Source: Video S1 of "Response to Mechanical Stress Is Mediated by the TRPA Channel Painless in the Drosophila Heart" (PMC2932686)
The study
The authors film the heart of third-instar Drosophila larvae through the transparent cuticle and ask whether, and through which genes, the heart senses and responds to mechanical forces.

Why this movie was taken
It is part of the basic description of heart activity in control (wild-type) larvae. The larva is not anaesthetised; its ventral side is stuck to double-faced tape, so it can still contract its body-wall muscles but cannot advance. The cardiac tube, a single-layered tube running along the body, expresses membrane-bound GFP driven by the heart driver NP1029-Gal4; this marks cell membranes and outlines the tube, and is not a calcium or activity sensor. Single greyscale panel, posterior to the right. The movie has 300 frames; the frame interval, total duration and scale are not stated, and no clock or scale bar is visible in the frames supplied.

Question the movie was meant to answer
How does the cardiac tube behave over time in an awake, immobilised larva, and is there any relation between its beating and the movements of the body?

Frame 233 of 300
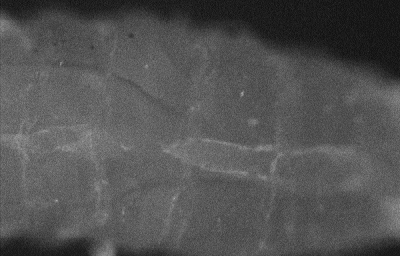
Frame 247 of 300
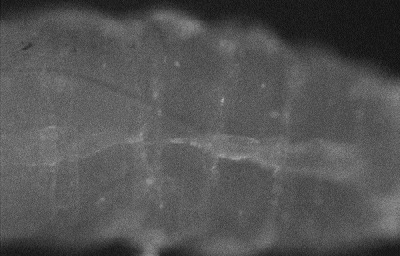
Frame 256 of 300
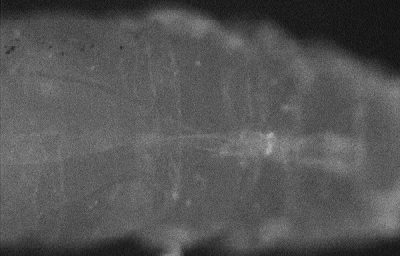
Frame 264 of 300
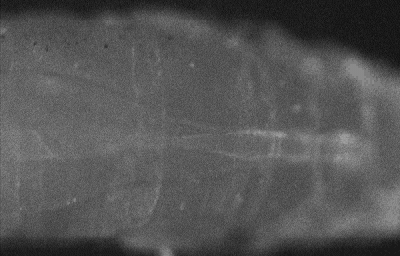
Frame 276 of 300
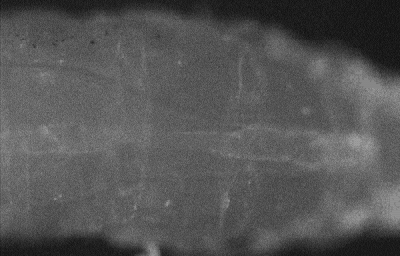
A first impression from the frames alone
The heart stops open, in diastole, during a strong body-wall contraction and restarts as the wall releases. Seen: after about 200 frames of beats roughly five frames apart, the last full gathering of the hind end is at 240. The walls then stay apart until about 277, about seven missed beats, while shortening passes through mid-body to the tail. Frames 1-33 show nearly the same body-wall sequence with no beat until about 33. Inference: this is a reversible arrest linked to strong movement. A heart simply squeezed shut would be narrow, and this one is held relaxed. The film cannot separate mechanical sensing by the heart from a nervous or hormonal signal sent with the motor programme.

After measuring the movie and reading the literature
Fly larva's heart stops during strong body contractions
When a stuck-down fly larva squeezes its body in a strong wave, its heart skips about six or seven beats and restarts as the squeeze passes, which is the effect the source paper itself reports, plots and explains.

What the films cannot test comes first: they do not separate force sensing by the heart from a nervous or hormonal signal. That rests on the source paper's experiments.

The heart of this awake, stuck-down larva does stop during a strong body-wall contraction, in 2 of 2 waves filmed. Kymographs at four positions show beats about five frames apart until frame 240, then none until about 277: near 37 frames, or six to seven missed beats. The opening 32 frames hold the end of an earlier arrest and are not a replay, because the image noise is unrelated. The body wall moves more than usual while the tube's own motion falls, so the image is not frozen.

The squeeze travels toward the tail. Three neighbouring segments are shortest at about frames 243, 246 and 255, and the last is longer than its starting length when beating resumes. 'Held open' needs a qualification: the tail end stays wide and the hind tube is open and still from about 262, but the tube slightly further forward is squeezed to a narrow cone at about 243-258. This favours arrest in the relaxed state with local squeezing on top.

Other movies fit. A second control (S3) and a cardiac rescue (S6) arrest during the wave, making 4 of 4 waves in three movies. No comparable arrest appears in an anaesthetised larva (S2), a heart-specific painless knockdown (S4) or a Pain4 mutant (S5). Those three were judged by eye, one larva each, and S4 seems to slow during motion. S6 resembles the main larva closely and may not be independent; this is inference.

The source paper, the nearest known work, reports all of this. It cites this movie for pauses of 2-3.5 s (n = 10) that coincide with the wave, plots a diastolic arrest in Figure 1B, shows action potentials stopping in Figure 1F, reproduces arrest in semi-dissected hearts, and argues that heart-autonomous Painless is needed. Figures 1-3 were viewed; Figure 4 concerns temperature. The published correction could not be read.

One small point remains. The paper cites Video S1 for a faster rhythm on restart. The first interval after the pause is longer than baseline in 4 of 4 restarts, and the slight speeding comes later in 3 of 3 filmed long enough. With so few larvae and coarse sampling this is a footnote. The finding is real, reasonably interpreted, and the paper's own main result.

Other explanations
1. Nervous or hormonal stop signal sent with the motor programme: for, onset at about 240 precedes the greatest shortening of the hind segment (about 255); against, that segment had already shortened from 91 to 76 px by 240, the heart-specific pain RNAi larva (1 of 1) did not arrest while moving, and pressure on a semi-dissected heart reproduces the stop (paper). Not testable in the films. About 0.1 as main cause; a contribution is not excluded.
2. Passive clamping, the heart squeezed so it cannot move: for, tube at x 200-240 is narrowed at 243-258; against, tail end wide and still, hind tube open and still at 262-276, S4 and S5 hearts beat through motion, and the paper's action potentials stop. About 0.04.
3. Focus or drift hiding beats: against, walls are sharp at 262-275 and beats absent at all four positions. About 0.01.
4. Chance spontaneous pause: against, 4 of 4 waves paused and no pause in about 200 frames between the two waves here. Under 0.01.

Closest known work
PMC2932686 (opened; source paper) is the nearest: same finding, same movie, with controls, mechanism and gene. Nothing of the submitted finding is left as new; only the order slow-then-fast at restart is not spelled out for intact larvae. PMC9515499 (passages opened): adult Drosophila hearts under hypotonic stress or pressure; loss of Piezo increases diastolic arrest; cites Senatore et al. for painless. Differs: adult, dissected, imposed stress, opposite sign of channel loss. PMC7189670 (passages opened): larval heart rate by impedance; no arrest linked to natural crawling waves in the passages read. Other hits seen as titles and openings only.

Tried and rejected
Repeated or spliced footage between the two waves: rejected, no shared noise. Automatic minima during the arrest: rejected after viewing frames and kymographs. Tail rms width fails where the body end is bright (frames 1-45, 140-160, 265-300), so kymographs were used. Is Video S6 the same footage or larva as the main movie? One script returned nothing. Later matching gave S6-to-main correlations of 0.33-0.58, against 0.46-0.58 between main frames themselves, with similar spots and outline. Different beat spacing argues against copied footage; the same larva is possible, not proved, as no other larva at that scale was tested.

